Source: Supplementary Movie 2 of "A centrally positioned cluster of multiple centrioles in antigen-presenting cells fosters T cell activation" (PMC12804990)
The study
The authors use mouse bone marrow-derived dendritic cells (DCs), matured with LPS, to ask how the number and arrangement of centrioles in a DC relate to immune synapse formation and T cell activation. They combine fixed and live imaging, drug treatments and computer modelling.

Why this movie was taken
It follows early DC-T cell encounters live. A DC expressing CETN2-GFP (green, marks centrioles), loaded with ovalbumin peptide, is confined under agarose with OT-II T cells, which recognise that peptide. T cells carry the calcium dye Cal520 (also green, brighter when calcium rises). DNA is blue (Vybrant DyeCycle Violet). This DC has two centrioles and contacts several T cells. White arrowheads point to the centrioles; the thin white line is not explained in the caption but appears to outline the DC. Single-panel confocal time-lapse, one frame every 20 s, clock in min:s from 00:00 to 29:40, imaging started directly after mixing. Scale bar 10 µm.

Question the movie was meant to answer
Where are the DC's centrioles, relative to each other, the nucleus and the T cells, over the course of the contacts?

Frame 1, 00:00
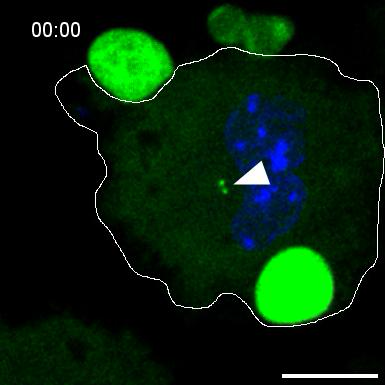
A mature dendritic cell (DC) displays ovalbumin peptide on MHC class II, and OT-II T cells that recognise it raise cytosolic calcium, which Cal520 reports. The DC's centrosome, built around two centrioles marked by CETN2-GFP, normally organises microtubules and, with them, the position of the Golgi and endosomes. In T cells the centrosome is known to move to the synapse; whether a DC's does so is less settled, and a DC with several partners would have to serve competing sites. The movie tests whether its centrioles stay central, separate, or move toward a T cell.

At the start, the DC is already engaged. One T cell sits in a pocket of its margin, and a second lies within its outline near the lower nuclear lobe, pressed in or overlapping it. Both have strong Cal520 signal, the second saturated, consistent with antigen signalling, although dye loading also varies and no earlier baseline exists. A dimmer pair of T cells, or one elongated cell, touches the DC's upper edge. The centrioles form a close pair about 1 µm apart, beside the indentation of the bilobed nucleus and near the cell's centre. They lie roughly 8–12 µm from the two bright T cells, so neither contact has drawn them to its interface.

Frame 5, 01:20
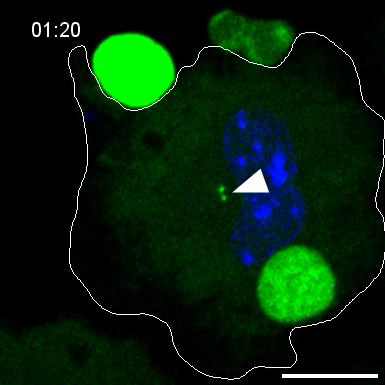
Calcium signalling in the two bright T cells proves dynamic and unsynchronised. The T cell in the margin pocket climbs to Cal520 saturation within 20 s and stays there, while the one near the lower nuclear lobe dips at 00:40, recovers by 01:00 and drops clearly by 01:20. Such swings are typical of T cell calcium signalling, where store release and entry compete with clearance; a slight focus shift could contribute. The elongated pair stays dim despite pressing deeper into the DC's upper edge, so contact has not yet triggered a strong rise there.

The DC is spreading, probably by actin-driven protrusion: its outline pushes out a broad lobe beside the lower T cell, advances along the opposite flank and rises beside the dim pair. Its nucleus shifts 1–2 µm toward the lower T cell, until they abut or overlap. The centrioles drift less than 1 µm the same way, still paired and central, so neither bright contact is selectively capturing them.

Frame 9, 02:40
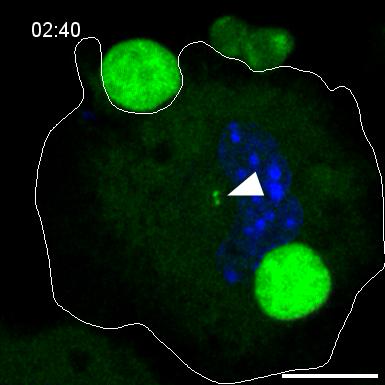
The two T cells with strong calcium signals trade places, so each responds on its own schedule. The pocket T cell holds saturated Cal520 through 02:00 and then falls within 40 s, while its partner beside the lower nuclear lobe jumps between 02:00 and 02:20 and stays near saturation through 02:40. These opposite changes in one optical plane argue against bleaching or a general focus shift. Because the pocket T cell stays in contact as its calcium drops, this is probably clearance or reduced entry rather than detachment. The dim pair still shows no strong rise.

The DC redistributes its margin, advancing about 3–4 µm along the flank opposite the nucleus, retracting a similar distance beside the dim pair, and raising a lip that embraces the pocket T cell more tightly. Its nucleus slides about 1.5 µm past the lower T cell, which seems to indent or overlap the lower lobe. The centrioles follow by just under 1 µm, still about 1 µm apart; their gap to each T cell narrows by only about 0.4 µm, consistent with drift alongside the nucleus rather than capture by a synapse.

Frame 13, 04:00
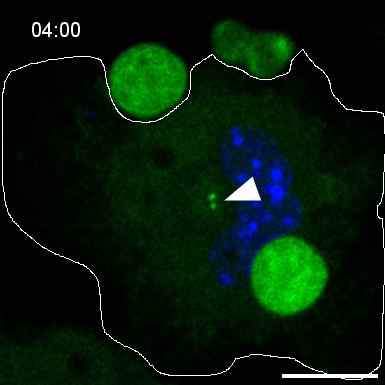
Both bright T cells now lower their calcium, in different ways. The pocket T cell declines steadily throughout, as if pumps slowly outpace entry after the first burst. Its partner by the lower nuclear lobe stays near saturation through 03:40 and then drops by about a quarter within 20 s at 04:00, though it remains bright, so signalling need not have ended. Both stay in place and the dim pair does not fade with them, so a shared focus loss is unlikely.

The DC keeps remodelling its margin. From 03:00 it extends a broad, thin sheet beside the pocket T cell, absorbing the earlier lip, and it also fills out past the lower T cell, while the lower flank opposite the nucleus retracts by about 5 µm. This looks like actin-driven spreading with local contraction. Beside the dim pair the edge rises only as a small point on one side and sinks slightly on the other, so that contact hardly grows, and its calcium stays low.

The centrioles shift only about 0.5 µm, still about 1 µm apart beside the nucleus. Large peripheral rearrangement thus leaves them central and favours neither T cell.

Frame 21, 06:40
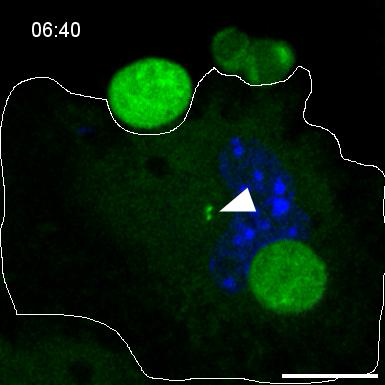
The two responding T cells switch roles again, each running its own calcium cycle. The one beside the lower nuclear lobe stays high through 04:20, falls sharply by 05:00, then partly recovers by 06:20. The pocket T cell weakens until about 06:20, then rises strongly within 20 s, probably through renewed store release and calcium entry. Its earlier fall was therefore not the end of signalling. It also flattens slightly against the DC. The dim pair remains in contact without a strong rise.

The DC remodels in two phases: by 05:40 it refills the lower flank that had retracted, advancing by as much as 10 µm, then withdraws its upper flank beyond the dim pair and lowers its margin beside the pocket. Nucleus, centrioles, pocket T cell and dim pair shift together by about 1–1.4 µm toward the advancing side, while the lower T cell barely moves, so the nucleus curves more closely around it. The centrioles remain paired about 1 µm apart, carried with the cell body rather than recruited to the reactivated contact.

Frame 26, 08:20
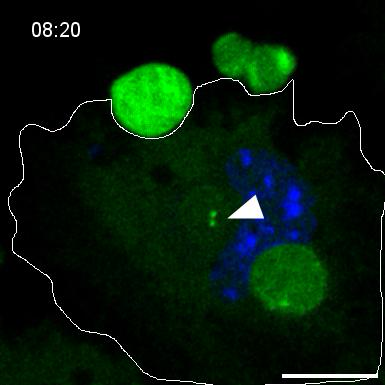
The dim upper pair joins in with a clear calcium response. Its Cal520 signal is flat until 07:40, rises by about 40% in both members within one 20 s frame at 08:00, and climbs further by 08:20. The DC's own signal does not change, so this is neither gain nor focus. Some eight minutes of contact thus preceded its rise, and the shared onset suggests one bilobed cell or two cells triggered together.

The two original responders keep their own timing. The one beside the lower nuclear lobe rises by about half at 07:00, holds through 07:20, then decays over about a minute, fitting rapid entry or store release followed by slower clearance. The pocket T cell sags at 07:20, recovers from 08:00 and approaches saturation by 08:20 without leaving its pocket.

The DC withdraws the flank opposite its nucleus by up to about 5 µm, leaving a scalloped edge, while beyond the upper pair a finger grows by 07:20 and broadens into a lobe by 08:20. Contraction coupled to new actin growth probably explains this.

The nucleus moves 1–1.5 µm away from the retracting flank, and the centrioles follow by about 0.7 µm, still about 1 µm apart. Their distances to both original responders barely change, so neither pulse attracts them.

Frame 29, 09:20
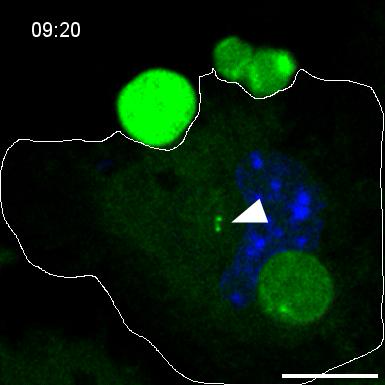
The upper pair's calcium keeps climbing, so all the partners have now responded to this DC. By 09:20 the whole-cell Cal520 signal of both members is nearly twice its level before 08:00, and a crescent on the outer member is brighter still. Unlike the quick pulses of the first responders, this is a rapid onset followed by a slow build, probably sustained calcium entry.

The T cell in the margin pocket also sustains its response, saturating Cal520 by 08:40 and holding through 09:20, while its partner by the lower nuclear lobe stays low.

The DC exchanges many small protrusions for broader lobes. By 09:00 it fills the notch beyond the upper pair, advancing about 4–5 µm, just as that pair's calcium builds, though the rise began first. By 09:20 its lower flank has pulled in by about 5 µm, setting off a rounded lobe on the side opposite the nucleus. The margin also drops about 3 µm along the pocket T cell's outer side, leaving it less enclosed, yet its calcium stays high.

Nucleus, centrioles and both original responders drift together by roughly 1 µm. The centrioles remain paired, about 1 µm apart, so three simultaneously raised or recently active contacts have not drawn them to any one.

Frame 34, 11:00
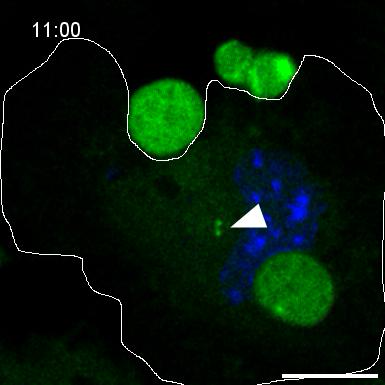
The upper pair holds its calcium response at a plateau. Its whole-cell Cal520 signal creeps up to about twice baseline by 10:40–11:00 in both members, with the crescent at the outer edge saturating; sustained entry is the likely source.

The DC meanwhile wraps the T cell in its margin pocket more deeply, reversing the partial exposure seen at 09:20. A thin sheet advances along the T cell's outer side, with a narrow finger touching the cell by 10:00. By 10:20 the cleft between finger and sheet has largely filled, and by 11:00 the traced margin has advanced about 10 µm. Actin-driven ruffling probably powers this, while the flank opposite pulls in by 2–3 µm.

Deeper embrace does not keep the pocket T cell's calcium high. Its Cal520 signal drops within 20 s after 09:20, rebounds at 10:00, then declines despite the enlarging contact, fitting clearance outpacing entry. The lower T cell brightens modestly by 10:20 and becomes slightly oval.

The pocket T cell sinks just over 1 µm inward, shortening its gap to the centrioles to about 9 µm. The centrioles move only about 0.5 µm and remain paired beside the nucleus, so the T cell accounts for the approach.

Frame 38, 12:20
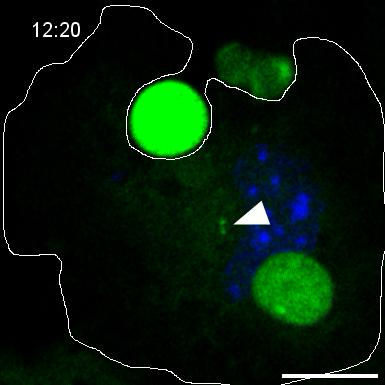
The upper pair ends its calcium response as abruptly as it began. Whole-cell Cal520 falls by nearly a third within 20 s at 11:20 and is back at its early level by 12:20, giving one response of about three minutes. The traced DC edge under it hardly moves, so clearance after entry shuts down is likelier than loss of contact.

The pocket T cell does the opposite: its calcium climbs in steps from 11:20 and saturates Cal520 at 12:20, while the DC folds a lip over it. The sheet on its outer side bends inward by 11:40 and caps it by 12:00, its tip about 6–7 µm further across, leaving an opening facing the upper pair. The rise begins before the lip closes, so added contact may reinforce signalling but did not clearly start it. The lower T cell brightens only slightly.

The DC refills its notched lower flank by about 5 µm, mostly between 11:40 and 12:00, probably by ruffling. The centrioles shift about 0.5 µm and remain paired, still 8–9 µm from the newly enclosed T cell's edge. Near-engulfment has therefore not recruited them.

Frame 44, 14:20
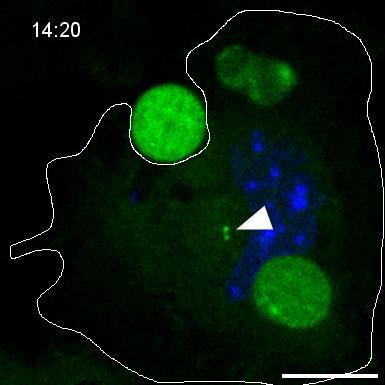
The DC gives up its near-engulfment of the pocket T cell and turns to the upper pair. The lip narrows at its base by 13:20 and is gone from the traced edge by 13:40, probably through contraction and loss of actin support, then a shorter shoulder regrows beside the T cell by 14:20. Between 14:00 and 14:20 the traced edge jumps about 9 µm, bringing the whole upper pair inside the outline. A thin sheet may have ruffled over or under them, but faint signal already lies beyond the pair at 13:40, so the sheet may be older than the outline suggests. The opposite flank pulls back about 4–5 µm, leaving a thin process.

The pocket T cell stays largely saturated through 13:20, eases slightly at 13:40 and falls clearly from 14:00, after the lip has withdrawn. Losing contact may therefore have helped to lower its calcium, although earlier falls came without uncovering. The lower T cell makes a weaker pulse, peaking near 13:20. The upper pair stays at its low level after its single response, even once covered.

The upper nuclear lobe moves about 1 µm toward the upper pair, but the paired centrioles drift roughly 0.7 µm the other way, so they follow neither the new sheet nor that lobe.

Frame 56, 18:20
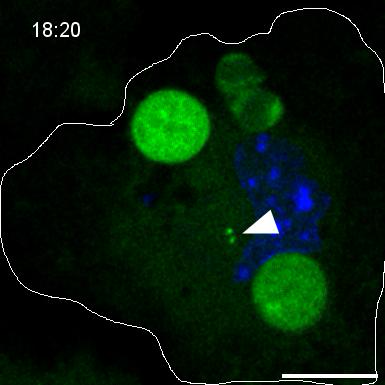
The DC envelops the pocket T cell again, but that cell's calcium does not follow the covering. Cal520 falls to a low at 15:00–15:20 while the cell sits in an open pocket, and recovers at 15:40 as the DC margin comes to lie beyond it. It then drops again at 16:00, just as a lobe is reaching about 8 µm further, and stays low to moderate until 17:40, through the lobe's withdrawal, before climbing from 18:00. Its own cycle of release, entry and clearance explains this as well as coverage does. A faint patch outside the traced edge beyond this cell at 18:00–18:20, from a thin DC veil or a neighbouring cell, also makes the extent of covering uncertain. The lower T cell stays low, reaches its minimum near 16:20, then slowly recovers.

The DC's thin process becomes a broad lobe from 17:00, probably through branched actin growth, as the flank below it retracts by up to 7–8 µm.

The upper pair pivots: its inner member moves about 3 µm inward to abut the upper nuclear lobe, still at low calcium. The lower nuclear lobe draws up about 2 µm, yet the centrioles shift only about 0.6 µm, still paired, suggesting that they are anchored fairly independently of nuclear shape.

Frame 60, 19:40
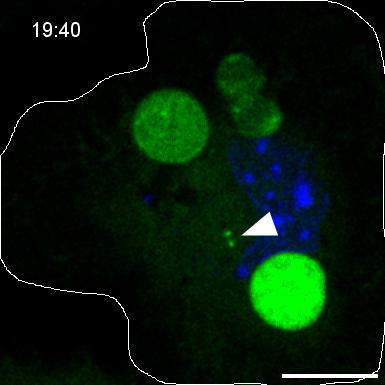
The two responding T cells swap roles once more. Calcium in the T cell beside the lower nuclear lobe dips slightly at 18:40, jumps by 19:00, holds, then saturates Cal520 at 19:40; this stepped rise probably combines store release with growing calcium entry. A small bright patch on its side away from the nucleus precedes the jump, but it persists whether whole-cell calcium is low or high, so compartmentalised dye is likelier than a local calcium source. The pocket T cell falls meanwhile, mostly between 18:40 and 19:20.

That fall comes while the DC's margin advances 5–6 µm beyond the pocket T cell and past the upper pair, so covering again fails to predict calcium. The DC also widens its lower lobe by about 3 µm, while the upper pair stays dim.

The centrioles shift only about 0.4 µm and remain paired, roughly 1 µm apart. Even a surge in the nearer T cell, whose edge lies about 4 µm away, has not drawn them in.

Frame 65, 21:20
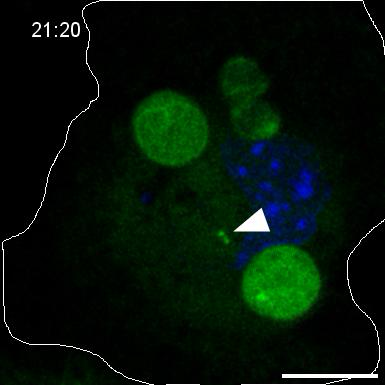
The T cell beside the lower nuclear lobe shifts from a sustained response to rapid calcium oscillation. Its Cal520 signal leaves saturation by 20:00, rebuilds through 20:20 to a second saturated peak at 20:40, then falls sharply by 21:00 and further by 21:20. Peaks about a minute apart suggest repeated release and entry alternating with clearance. The bright patch noted earlier persists while whole-cell calcium is low, favouring compartmentalised dye over a local calcium source. The pocket T cell and upper pair stay low.

The DC redistributes its margin. By 20:20 a cleft cuts in beyond the pocket T cell, then opens out as that flank retracts about 5–6 µm. Meanwhile the notched lower flank refills by up to 12 µm, mostly by 20:40, and from 21:00 the edge beyond the oscillating T cell pulls in by at least 4 µm, probably through local contraction.

The lower nuclear lobe and oscillating T cell shift together by about 1 µm. The centrioles move about 0.6 µm, remain paired, and stay roughly 4 µm from that T cell, so repeated pulses have not recruited them.

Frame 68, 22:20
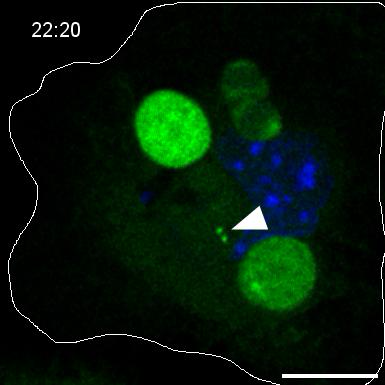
The two responding T cells exchange roles again. Calcium in the pocket T cell stays low through 21:40, jumps by more than half within 20 s at 22:00 and is still climbing, just short of Cal520 saturation, at 22:20, probably as store release leads into calcium entry. The T cell beside the lower nuclear lobe makes a third, smaller peak at 21:40, a minute after its last one, then falls by 22:00 and stays low; its oscillation is damping without detachment. The upper pair remains dim.

The DC spreads about 6 µm further beyond the pocket T cell, mostly between 21:40 and 22:00, just as that cell's calcium rises. Given the earlier mismatches, this timing may be coincidental. The DC also refills the notch beyond the lower T cell by nearly 4 µm, while its lower flank withdraws by a similar distance, probably through contraction.

The lower T cell and adjoining nuclear lobe move together about 1 µm toward the upper lobe. The centrioles shift only 0.3–0.4 µm and stay paired, so the narrower gap to that T cell, now about 3 µm, reflects mainly its own movement, not centriole recruitment.

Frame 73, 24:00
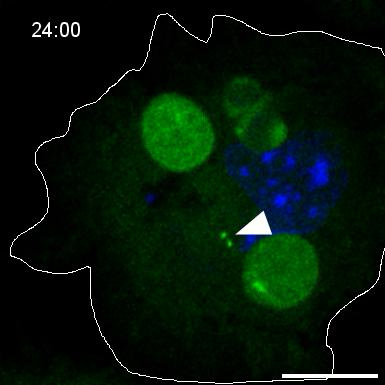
Calcium falls in the pocket T cell while its partner stays low, so both responding T cells are quiet together, as they were for much of 15:00–17:20. The pocket T cell's Cal520 signal goes on rising to saturation at 22:40, steps down by 23:00, pauses, then falls further by 23:40. Clearance is probably overtaking entry, since it stays well inside the DC margin. The lower T cell shows only small ripples. The upper pair remains dim, with only small patches at the inner member's edge.

The DC contracts over much of its periphery. Its lower flank opposite the nucleus pulls in by about 8 µm, leaving a thin process at 23:20 that then widens at its base, and the margin beyond the lower T cell withdraws by at least 5 µm; only the lower edge advances, by 3–4 µm. Actomyosin contraction is likely.

Nucleus and upper pair shift about 1 µm, the paired centrioles about 0.6 µm, alongside the pocket T cell. Their gap to the lower T cell shrinks to under 3 µm, but that cell's calcium is low and no centriole reaches its edge, so contraction neither splits the pair nor sends it to a contact.

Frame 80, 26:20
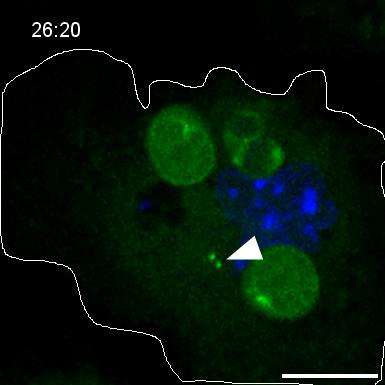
The DC moves its centrioles as part of a whole-cell-body shift, their largest so far. From 24:00 to 26:20 they travel about 2.5 µm away from the upper margin, widening briefly to about 1.3 µm apart near 25:00 before returning to roughly 1 µm. The nucleus and upper pair move about 2.5–3 µm in much the same direction, the two responding T cells only 1.2–1.5 µm. The gap to the lower T cell reaches its minimum, about 2.5 µm, at 24:20 and then opens to about 3.3 µm, so the centrioles pass that cell rather than docking, which favours transport with the nucleus over recruitment.

Contraction probably helps drive this: the upper margin first extends beyond the pocket T cell, then pulls back from 25:20, ending about 6–7 µm below its 24:00 position and close to that cell. The DC meanwhile spreads a broad sheet opposite the nucleus and, by 25:20, refills the notch beyond the lower T cell.

Both responding T cells pulse briefly together at 24:20, by similar amounts, then decline and stay low. The upper pair does not brighten with them, so a general focus change is unlikely; coincident timing may be chance.

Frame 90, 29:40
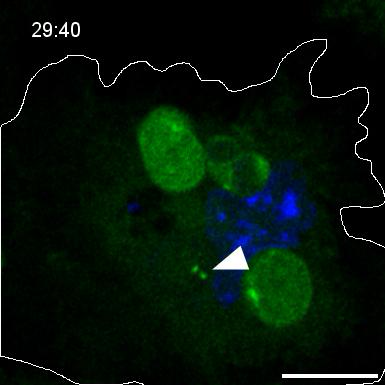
The DC again carries its centrioles along with its cell body, and they still stop at no T cell. They travel about 2 µm, mostly by 28:00, as the nucleus moves a similar distance; the lower T cell shifts only about 0.6 µm. Its gap to the centrioles therefore widens from just over 3 µm to about 5 µm at 28:00, ending near 4.6 µm, while the small lower nuclear lobe comes into view between them. The centrioles gain no ground on the pocket T cell either.

The motion accompanies broad spreading opposite the nucleus: the DC fills its lower flank, with at least 7 µm of that advance between 27:20 and 28:00, probably by actin-driven protrusion. The margin beyond the nucleus then retracts into a scalloped, notched edge from 28:40.

The pocket T cell elongates and makes a modest calcium pulse from 26:40, peaking at 27:40, then eases; the lower T cell stays low, and its persistent bright patch swings to the edge facing the centrioles. The upper pair pivots to touch the pocket T cell, without surging.

By the end, half an hour of repeated calcium pulses has left the centrioles paired, about 1 µm apart, beside the nucleus.

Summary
The dendritic cell (DC) presents ovalbumin peptide to OT-II T cells, and Cal520 reports their calcium responses. Two T cells, one in a margin pocket and one beside the lower nuclear lobe, were already bright at 00:00 and then pulsed, each on its own schedule. The pocket cell saturated around 00:20–02:00, 08:40–09:20, 12:20–13:20 and 22:40; the lower cell was near saturation at 02:20–03:40, made a smaller pulse at 07:00, and peaked at 19:40 and 20:40. After 24:20 both were mostly low. The dim upper pair made one response: calcium jumped in both members at 08:00, built to about twice baseline by 11:00 and was gone by 12:20. Store release, calcium entry and clearance probably shape these responses.

The DC continually extended and retracted its margin, probably by actomyosin activity. It nearly engulfed the pocket cell at 12:20, released it by 13:40, and later brought all its partners within its outline. The nucleus shifted, most strongly after 24:00, and its lower part curved around the lower T cell. The centrioles drifted about 5 µm in small steps by 24:00 and another 4–5 µm after it, ending roughly 9 µm from their starting point, still paired.

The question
The DC's centrioles stay together throughout, 1.0 µm apart on average (0.8–1.3 µm). They remain within about 3 µm of the nucleus, first by its indentation and finally beside the lower lobe. They reach no T cell interface. Their gap to the pocket T cell falls from about 12 to 8.5 µm by 12:20 and then stays at 8–9 µm. Their gap to the lower T cell falls from 8.7 to about 2.5 µm at 24:20, then reopens to 4.6 µm, because the centrioles move on with the nucleus while that cell lags. The approach runs through high and low calcium alike, so cell-body movement probably explains it, but weak attraction remains possible. In the companion movie with a single T cell, the two centrioles likewise stay beside the nucleus, on its side away from the T cell. The movie answers pairing and nuclear position clearly, and recruitment only partly: it shows one DC in one optical plane.

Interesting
1. The T cells gather around the DC's centre. The upper pair travels about 14 µm and the pocket cell about 11 µm inward, while the lower cell moves under 2 µm. The DC may draw partners inward, or slide over them under confinement. The convergence is clear, its cause uncertain. Fast z-stacks with a DC membrane label, with and without actomyosin inhibitors, would test this.

2. The partners signal independently. The two responders' calcium levels are no more alternating or synchronous than time-shifted copies of the same traces, and neither reliably follows DC coverage. The upper pair responds only after eight minutes of contact, yet both members switch on and off together, as if they were one bilobed cell or coupled. Many DCs with several partners, a T cell membrane label to resolve the pair, and MHC-blocking controls would tell.

3. A bright patch in the lower T cell is visible from about 05:00 and creeps along the cell's edge: its direction starts about 130° from that of the DC's centrioles, is about 90° off by 10:40 and only about 30° off by 29:20, partly because the centrioles move too. It could be dye in an organelle that polarises with the T cell's centrosome, or mere cell rotation; a similar, fainter patch in the pocket cell ends up facing away, so this is speculative. Labelling T cell centrosomes and organelles would test it.

